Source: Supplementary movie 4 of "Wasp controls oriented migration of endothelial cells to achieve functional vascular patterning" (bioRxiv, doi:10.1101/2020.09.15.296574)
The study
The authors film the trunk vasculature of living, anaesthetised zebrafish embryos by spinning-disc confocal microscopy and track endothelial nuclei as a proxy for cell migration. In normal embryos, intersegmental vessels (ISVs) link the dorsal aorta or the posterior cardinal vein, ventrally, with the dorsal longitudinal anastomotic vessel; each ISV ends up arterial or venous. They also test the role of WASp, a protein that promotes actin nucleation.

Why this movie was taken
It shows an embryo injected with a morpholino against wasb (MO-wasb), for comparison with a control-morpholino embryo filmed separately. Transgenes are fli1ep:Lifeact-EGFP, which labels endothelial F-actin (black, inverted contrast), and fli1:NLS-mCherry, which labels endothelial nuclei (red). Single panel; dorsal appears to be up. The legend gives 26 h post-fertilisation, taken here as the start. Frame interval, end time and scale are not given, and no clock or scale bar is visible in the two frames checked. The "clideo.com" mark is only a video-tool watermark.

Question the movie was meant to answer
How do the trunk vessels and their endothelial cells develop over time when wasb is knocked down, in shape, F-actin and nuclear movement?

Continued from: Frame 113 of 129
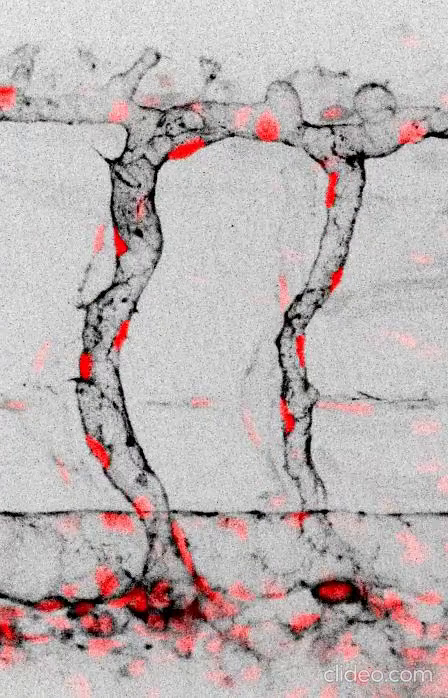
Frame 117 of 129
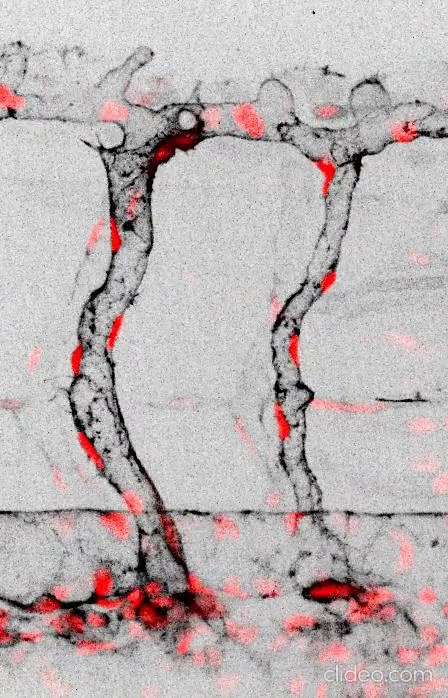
The first ISV is recruiting its own wall cells for division at both ends. At its DLAV junction, a compact nucleus spills NLS-mCherry along the curved wall, the cell rounds against the vessel, and the mass then lengthens with two brighter regions, probably daughters aligned with the vessel. The connection persists throughout.

On the venous link, the third venous cell's long nucleus first shortens without much climbing; NLS-mCherry then floods a thin body extending past the aortic roof, so this cell is also entering mitosis. Having stalled there for many frames, it may now add cells to the link without migrating. The stalk above narrows but keeps paired borders.

In the second ISV, the top nucleus reaches the DLAV neck and wedges there, while those below largely hold position. Beneath it, an already flattened venous cell lengthens along the vein as an F-actin arch forms over a paler space and reaches toward the ISV base. This is perhaps renewed sprouting, without visible entry. This morphant therefore still combines local proliferation with selective dorsal migration.

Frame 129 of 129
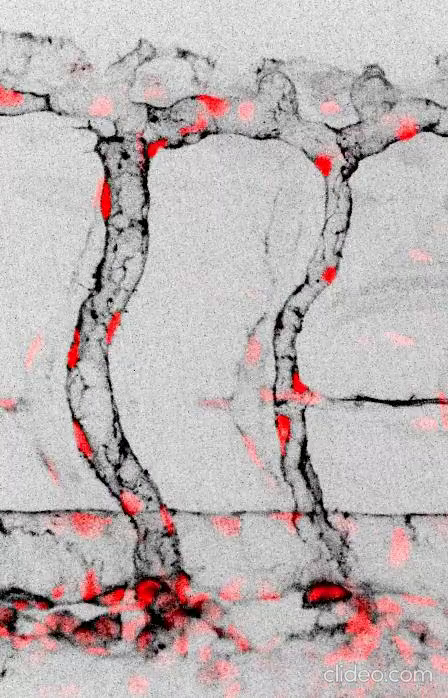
Both divisions in the first ISV finish and leave the tubes intact. At the DLAV junction, the daughters separate along the wall, one settling at the ISV's shoulder and the other moving into the DLAV. On the venous link, the elongated mitotic cell yields an upper nucleus that halts at the aortic roof, while its likely sister drops to the vein. Venous entry otherwise stays stalled, though the uppermost ISV nucleus climbs.

In the second ISV, the lower daughter of the bend division stretches and descends to the myoseptum, nearing the lowest stalk nucleus, while its sister above the bend hardly moves. The sisters therefore part in a tube with no common direction, again suggesting local rearrangement. Below, a Lifeact-rich column spans from the venous cell to this ISV's base and continues as a thick strand along one wall of the lower stalk. The sprout has probably made its firmest contact yet, which weakens my view that the vessel stays arterial; no nucleus enters, and an open link is not shown.

A myoseptal nucleus first edges away from this ISV, then a nucleus moves back across its level as an actin-rich process thickens farther along the myoseptum, perhaps from another cell.

At the end, this morphant has connected, tube-like vessels with continuing division, protrusion and migration. Any subtler wasb defect in speed or direction needs the control.

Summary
Endothelial cells built the trunk circuit by sprouting, joining, opening tubes, and then moving and dividing within them. Only the start (26 hpf) is timed, so I use frame numbers. At frame 1, thin ISVs held two or three labelled nuclei and actin-rich tip cells probed for neighbours. Filopodia began to bridge the last DLAV gap at about frame 12, and both leading nuclei reached the DLAV by frame 13.

At frames 28–29 a venous cell squeezed past the aortic roof into the first ISV, followed by another at about 51–53; a third stayed in the link from about 70 until it divided there at 117. Paired Lifeact borders spread through the first ISV by frame 50 and reached the second ISV's base by 65, probably marking lumens. Divisions, from a venous cell at frames 2–4 to the end, added cells without visible vessel breaks. After about frame 72, nuclei moved selectively, some reversing. By frame 129 the first ISV was wide and broadly linked to the vein. The second was narrower; an actin column joined it to the vein at about frames 74–76, faded, and re-formed near the end. Flow was never visible.

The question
The movie answers partly. It clearly describes this wasb-morpholino embryo: filopodia and anastomosis persist (frames 1–15), thin actin-dense stalks become wider tubes (32, 65, 92), and the first ISV probably gains a venous connection (28–50). Lifeact shifts from spiky tips and dense cords to wall borders and junction-like lines. Nuclei move dorsally early and climb from the vein, but later stall, shuffle or reverse (72–129).

The separate control-morpholino movie, clocked at 10 min per frame, shows the same stages: tip nuclei reach the DLAV, venous cells enter (first at about 300–310 min), stalks open, and cells divide. One contrast is that both complete control ISVs become broadly linked to the vein, whereas here only the first does. Because ISV fates normally alternate and each movie shows one embryo, this may be ordinary variation. The morpholino therefore did not abolish these processes here.

Whether it slows migration, alters direction or delays venous entry cannot be judged without this movie's frame interval and scale, more embryos and proof of knockdown. Residual Wasb or related actin nucleation promoters could also mask an effect.

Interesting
1. Venous cells queued at the aortic roof after the first entry (frames 53–117), and after one division a daughter dropped back to the roof (86). The roof could be a mechanical or signalling bottleneck, or reflect opposing flow. The pause is clear; its cause is unknown. Test by tracking wasb morphants and controls with labelled blood cells, and by stopping flow.

2. Dividing cells temporarily narrowed ISVs, which then reopened (46, 57). Mitotic rounding may squeeze a small lumen before pressure reopens it. I am confident of the narrowing, less so of lumen closure. Test with dye angiography, membrane markers and timed mitotic block.

3. The second ISV met the venous sprout twice (about 74–76 and 117–129) without a nucleus entering. In normal embryos, ISVs often form three-way links with aorta and vein that later resolve, and sprouts that detach can become lymphatic [PMC6737902]. The contacts are visible; whether they are open, or would resolve, is not. Test with angiography, later filming, controls and wasb mutants. The dorsal spikes and loops of the DLAV (92–129) are less telling, since the control DLAV grows similar arches.

